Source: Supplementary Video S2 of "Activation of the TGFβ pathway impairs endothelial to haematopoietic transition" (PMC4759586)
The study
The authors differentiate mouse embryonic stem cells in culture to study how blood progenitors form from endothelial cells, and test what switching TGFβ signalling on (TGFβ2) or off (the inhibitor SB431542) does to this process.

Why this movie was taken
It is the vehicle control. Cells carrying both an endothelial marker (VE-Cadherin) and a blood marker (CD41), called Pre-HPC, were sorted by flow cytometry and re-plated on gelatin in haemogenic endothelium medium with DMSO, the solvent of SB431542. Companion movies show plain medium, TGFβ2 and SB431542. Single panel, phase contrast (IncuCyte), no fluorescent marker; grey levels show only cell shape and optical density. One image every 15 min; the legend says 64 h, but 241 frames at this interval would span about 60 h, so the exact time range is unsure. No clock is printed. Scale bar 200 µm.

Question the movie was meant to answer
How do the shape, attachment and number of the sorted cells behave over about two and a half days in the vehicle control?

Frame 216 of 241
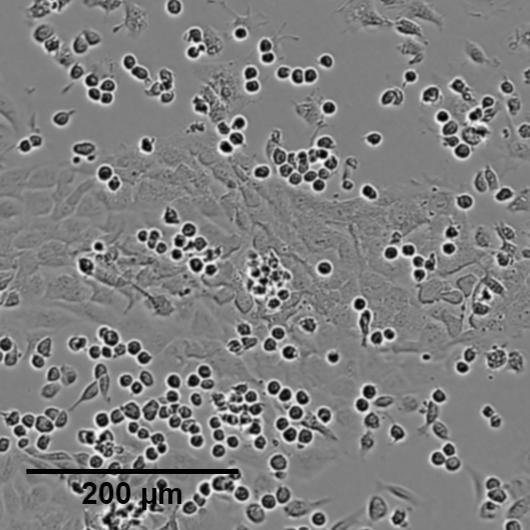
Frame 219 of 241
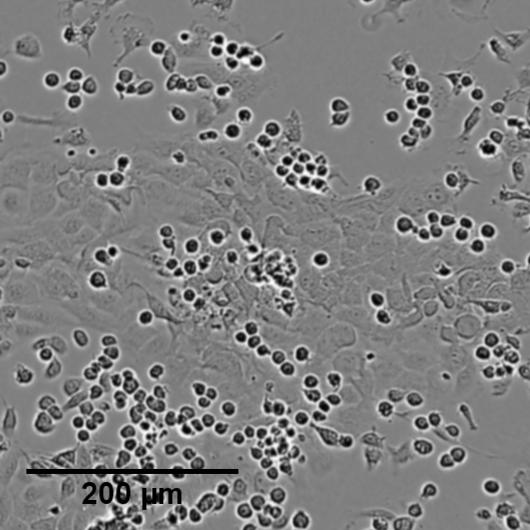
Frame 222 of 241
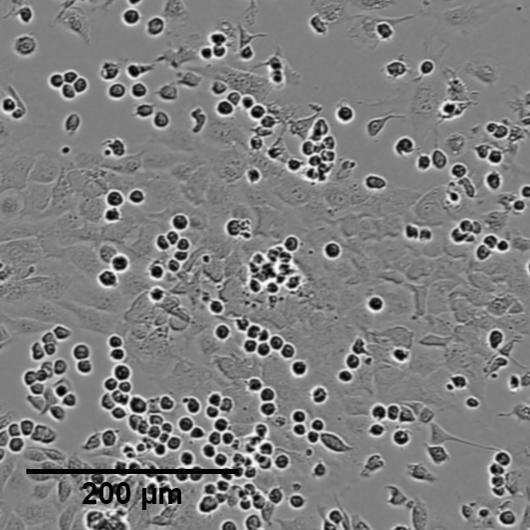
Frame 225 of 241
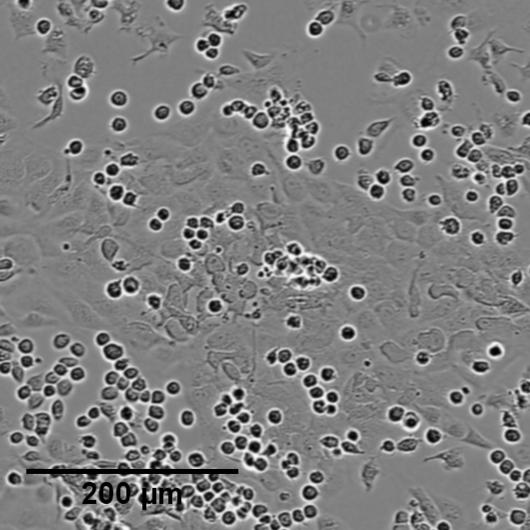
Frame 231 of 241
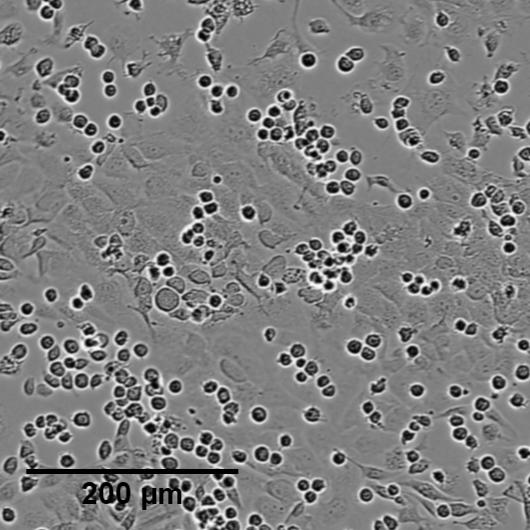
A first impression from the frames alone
Pale, smooth circular or oval outlines about 20 µm across appear and vanish among the flat cells. The close-ups show low-contrast ovals with sharp thin rims from about frame 216. The clearest is a near-perfect circle at frame 231, which the notes say was gone 15 min later. Their interior matches the background, unlike the dark refractile blood-like cells or the blebbed apoptotic cells. Established knowledge: lytic death (oncosis, necroptosis, pyroptosis) can swell a cell into a pale balloon that then ruptures, while apoptosis gives fragments. Inference: these could be ballooning cells, giving a second death mode. They could also be thin spread macrophage-like discs, fluid-filled domes under the layer, or giant macropinosomes. They are frequent only late and mostly at one site, which the notes do not explain.

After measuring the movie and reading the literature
Pale ovals are probably living flattened cells
Pale, thin-rimmed ovals seen late among the flat endothelial cells in two of six movies look more like living cells flattened in or under the sheet than cells swelling up to die, but how deep they lie and what they are was not tested.

The tests that would decide this finding, depth, cell identity, membrane integrity and a tracked dark-to-pale change, cannot be made on label-free frames 15 min apart. What follows is a reading of shapes.

Late in this vehicle-control movie, pale ovals with thin rims do lie among the flat endothelial cells. Interiors of the three measured objects (119-126 grey levels) are near the background median (128), while dark round cells average 59. Their diameters are 16-21 µm; the dark core of round cells is about 11 µm. Examples occur from about frames 204-211, and most are tiles, arcs and lobes.

Ballooning before lytic death is not supported, though not excluded. The showcase circle, one object, is in two frames. It does not enlarge (20.8 then 18.9 µm, a difference of two measuring steps), and at 232 pale tiles occupy its site without visible debris. Two facts caution against any neat reading: its rim and halo strengthen at 231, so it may be rounding up, and 231 is one of the sharpest frames.

The untreated movie S1 is the best comparison. On one adherent patch, over 16 consecutive frames, pale outlines round up into a near-perfect 17 µm circle, become lobed and regroup. That resembles moving cells. Five of 12 hand-picked crops from the two movies show dark and pale parts touching or in one cell, as expected for a cell part-way into a sheet, but they were selected and overlap could produce them.

Recurrence is limited: clear in one of five other movies, weak in S5, uncertain in S4, not recognised in S3 or S6. S4 and S5 are rich in round cells yet lack many smooth ovals, so the ovals do not simply follow blood-cell number. My automatic detector was unspecific, firing most in S3, and gives no usable counts.

My best reading is living cells flattened within or under the sheet (about 70%), with blood cells beneath endothelium as the leading form (about 45%). The nearest paper I opened scores 'phase-dark hematopoietic areas ... beneath the stromal layer' (PMC2570655); flattening into endothelium is described for melanoma cells (PMC4266671). Only the setting would be new.

The source paper counts round cells and, in the text read or searched, does not describe the ovals. Figs 3A and 7A are too coarse. Confocal z-stacks with CD41/CD45, VE-Cadherin and propidium iodide every 1-2 min would settle it. Interest is low: an ordinary behaviour is likely.

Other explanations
1. Ballooning lytic death (first reader): about 5% for the population, 10-15% for the single main circle. For: round, gone in 15 min, halo brightens. Against: no enlargement between the only 2 frames, no remnant seen at 232, and S1 outlines reshape like motile cells. No death dye and only 15 min sampling, so not excluded; a fast rupture could be missed.
2. Spread macrophage-like cells on or within the sheet: about 15-20%. For: Spi1, Itgam and Mpo are measured in these cultures, Csf1 detected in the BL-CFC secretome. Against: spread cells in bare areas are granular and ruffled. Overlaps with the best explanation.
3. Overlapping endothelial lamellae or cell boundaries: about 10%. Explains arcs, not full closed outlines.
4. An endothelial or other adherent cell rounding up, for example for division: possible for the main circle (rim and halo strengthen at 231), about 15% for that one object; no daughter pair could be assigned.
5. Fluid domes or giant macropinosomes: below 5%; outlines do not stay in place.
6. Focus artefact: not the origin (many frames, two movies), but sharp frames exaggerate the outlines.

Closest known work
Nearest opened: PMC2570655 (passages). Its Methods score cobblestone areas as 'phase-dark hematopoietic areas of at least five cells beneath the stromal layer'. Same: haematopoietic cells with altered refractility below an adherent layer. Differs: human CD34+ progenitors on MS-5 stroma, scored at 2 and 5 weeks; here mouse ES-derived cells on endothelium from the same sorted population within 64 h. It supports the kind of behaviour, not the identity of these ovals. Left as new, if correct: only the setting.
PMC4266671 (passages): uveal melanoma cells flatten into an endothelial monolayer, then migrate beneath it. Same: flattening in and under endothelium. Differs: tumour cells, hydrogel.
PMC4823073 (passages): only a reference title was found, Burger 1999, 'spontaneous migration beneath bone marrow stromal cells'; that paper was not opened.
PMC10962148 (passages): nothing relevant. PMC8039384: abstract opening only.
Seven searches gave no report in re-plated Pre-HPC cultures; openly licensed titles and abstracts only.

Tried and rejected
Automatic closed-outline detector: it found the reference circles (main 230, 231; S1 230) but failed as a counter. At loose settings its highest counts were in S3/TGFβ2 (up to 13 per frame) where I see no ovals; at the strict setting 9 hits remained (4 main, 2 S1, 3 S3, 0 S4), and by eye only 4 of 9 were pale ovals (main 230, 231 twice, S1 230); the 3 S3 hits were a gap, a granular cell and texture. Taken at face value these counts do not support more ovals in blood-rich movies, so no such claim is made. The S1 223 oval was not at its listed position, so its recall is also poor. 
One script failed on RGB frames and was rerun. Not run: tracking dark to pale, measured overlap of ovals with a segmented sheet, blinded counting.

